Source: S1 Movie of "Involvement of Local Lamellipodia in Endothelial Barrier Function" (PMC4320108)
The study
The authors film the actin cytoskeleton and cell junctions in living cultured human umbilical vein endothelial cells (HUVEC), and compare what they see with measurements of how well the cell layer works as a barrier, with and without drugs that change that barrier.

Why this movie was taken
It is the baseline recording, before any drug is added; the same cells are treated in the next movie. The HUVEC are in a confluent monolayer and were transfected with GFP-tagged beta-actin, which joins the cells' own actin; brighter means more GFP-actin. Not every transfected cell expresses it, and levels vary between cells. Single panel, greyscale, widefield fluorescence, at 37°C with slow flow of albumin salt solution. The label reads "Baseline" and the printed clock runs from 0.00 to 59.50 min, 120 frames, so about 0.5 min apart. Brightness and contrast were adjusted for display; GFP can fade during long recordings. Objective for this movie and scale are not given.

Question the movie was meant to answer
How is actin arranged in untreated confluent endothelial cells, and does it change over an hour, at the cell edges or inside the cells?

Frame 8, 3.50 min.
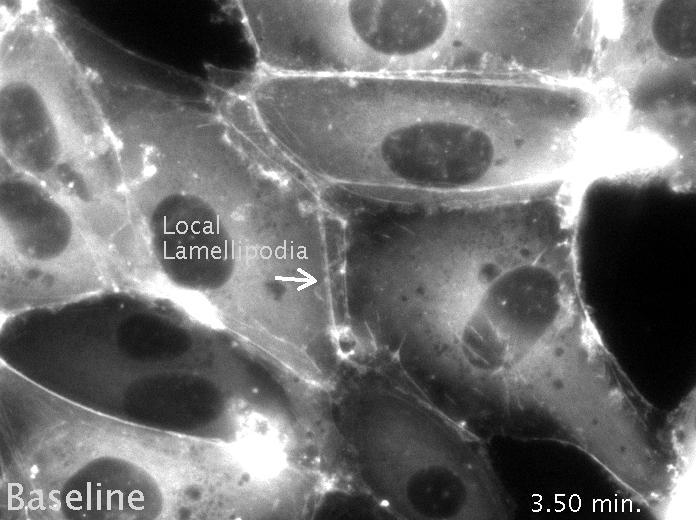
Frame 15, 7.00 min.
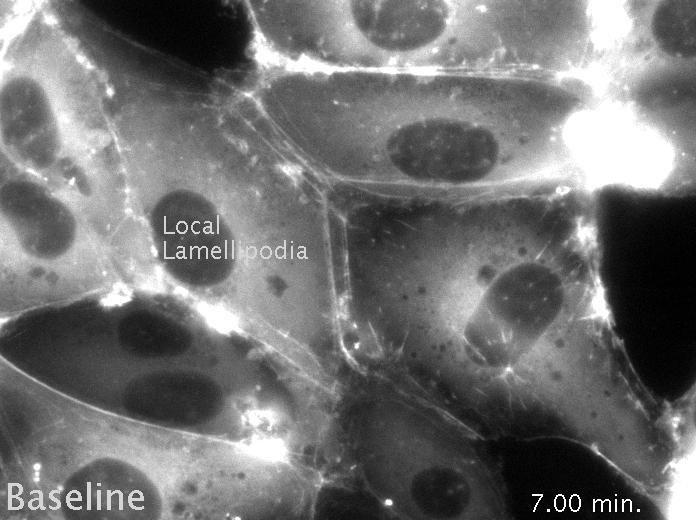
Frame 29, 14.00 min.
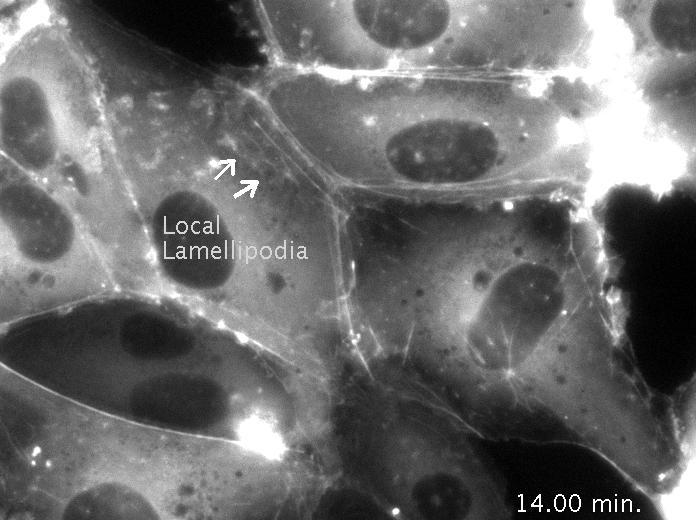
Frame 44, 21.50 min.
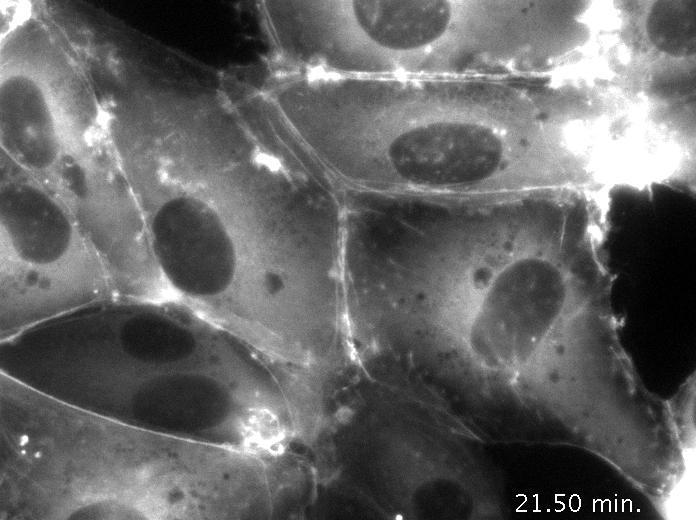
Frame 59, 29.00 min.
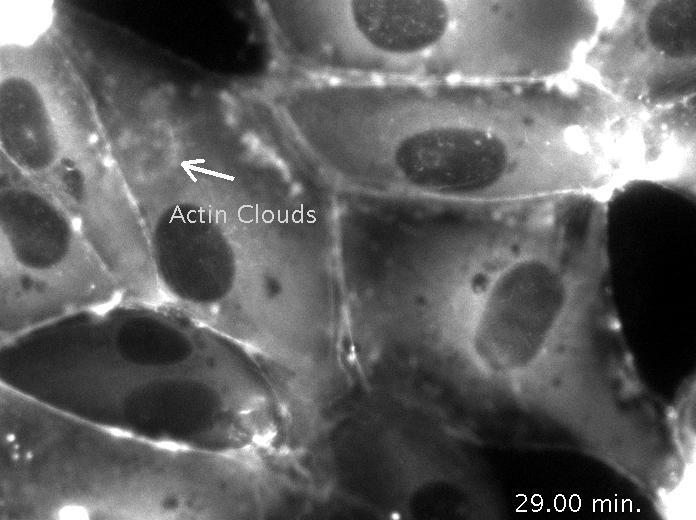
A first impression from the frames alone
Actin clouds and rings recur at roughly 5-10 min intervals in one cell, like an excitable cortex. Seen: actin assembles at 4-6, 9.5-12, 17-19, 24.5-28.5, 33-35.5, 41.5-44 and about 52 min. It often starts as a patch, opens into a ring with a paler centre, breaks into specks and returns in the same part of the cell. A crescent is present at 59.5 min. The authors label the clouds, but the background does not explain why they recur or why this cell dominates. Known: travelling branched-actin waves occur in other cell types. Inference: local activation followed by a recovery phase sets the interval. The late haze from 52 min on makes a fixed period doubtful.

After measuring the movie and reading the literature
Actin rings repeatedly expand inside one endothelial cell
In one resting endothelial cell, patches of actin lit up about seven times in an hour in the same region, and the two clearest opened into expanding rings; the authors already call these actin clouds, and no regular rhythm or cause is shown.

What the evidence does not show comes first. No period is established: the autocorrelation hump near 8 minutes is matched by detrended noise in 16-40% of trials. A positive control shows that the test would catch a strong strict 8-minute clock but would usually miss one with 2 minutes of jitter. No movie of independent cells shows a clear ring (0 of 4 opened, one of them not analysed). Dominance of this cell over its neighbours could not be measured.

What is seen is real. In one resting HUVEC, actin brightens in the region between the nucleus and the upper edge in all seven episodes listed by the first reader, near 4-6, 9.5-14, 17-20, 24.5-29, 33.5-36.5, 41.5-45.5 and after 52 minutes. Two of the seven, at 33.5 and 41.5 minutes, clearly start as a patch, hollow out and widen for 2-2.5 minutes. Kymographs show fronts leaving in both directions, and one arc reaching the nucleus. Speed is roughly 1-2 um/min, using a scale bar read by eye from Fig 1A. Before 50 minutes the activity does not follow focus; focus loss at 51-53 minutes hides the onset of the last episode.

S2 follows the same cell after thrombin. Clouds vanish, as the paper reports. About 18.5 minutes later one patch appears in the same zone and opens into a ring, and a second spot lights at its centre about 2.5 minutes after the first, becoming an inner ring. This speaks against one fixed 7-8 minute recovery time, although thrombin may have altered the cell. It is a single event.

The best reading is a self-organised actin wave in this cell. Dorsal ruffles and face-on lamellipodia remain open; edge lamellipodia move at about 2.5-3.3 um/min at baseline, so speed does not decide. Excitability, recovery, Arp2/3 and the membrane surface are untested inference.

The source paper already describes concentrically expanding rings, calls them clouds, marks one in this cell in Fig 1A and reports their loss with thrombin. S1, S2 and S4 Figs measure edges and fibres, not clouds. Waves of similar speed are known in U2OS cells, and recurrence with a 6-minute period in fibroblast dorsal ruffles. What is left as new is small: an event list and one double ring, in one cell.

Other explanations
1. Circular dorsal ruffles or macropinocytic cups (about 25%, overlapping as they are also active-medium waves). For: rings, 6 min mean period in fibroblasts. Against: reported 0.12 um/s, about 7 um/min, several times faster. Surface not resolved.
2. Ordinary lamellipodia of this or an overlapping neighbour seen face-on (about 20%). For: some clouds touch a border; the paper says clouds near an edge give lamellipodia; similar speed. Against: the 41.5 min ring and the S2 ring start in the interior.
3. Sealing of small transcellular holes (about 5%). For: endothelial cells are reported to do this (abstract only). Against: no dark hole comes before the patch and the ring expands.
4. Focus, display or frame artefact (<3% before 50 min). For: black frame 83, focus loss 51-53 min. Against: a check.
5. Random nucleation without memory, as the account of timing (about 50%). For: checks, and the 2.5 min refire. Against: only 2 clean quiet gaps.
6. Effect of illumination or GFP-actin expression: not testable.

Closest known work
Nearest: PMC4320108 (source, opened by passages): the same rings in the same cell, named actin clouds. What is left: the event list, the failed period test and the unreported-in-passages S2 double ring, all in one cell.
PMC3206032 (opened by passages): ventral F-actin waves in U2OS, 1.61+/-1.06 um/min, Arp3-positive; same speed scale, spots and fronts; different cell type.
PMC4289068 (opened by passages): dorsal ruffles as an active medium, recurrent, mean 6 min; different cell type and faster (0.12 um/s).
PMC7815704 (opened by passages): endothelial junctional lamellipodia; no interior rings in the passages returned.
PMC6119192 (abstract only): oscillating junction-based lamellipodia; edge only.
PMC8185649 (abstract only): 230 nm WAVE rings and transcellular holes; different scale.
PMC3308626 (tried, not in open collection): same group, may describe these earlier.

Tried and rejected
First traces and kymographs had arrow boxes displaced by the 20 px title bar; redone in a check. The near-regular 7.5 min spacing in a check did not survive re-masking. Cross-cell SD comparison was uninformative. Automatic S2 ring radius was disturbed by nearby fibres; raw images used. Period test given a positive control after the first draft: sound for a strict strong clock, weak for jitter of 1-2 min. Searches for endothelial interior actin waves gave no direct match in open titles and abstracts.

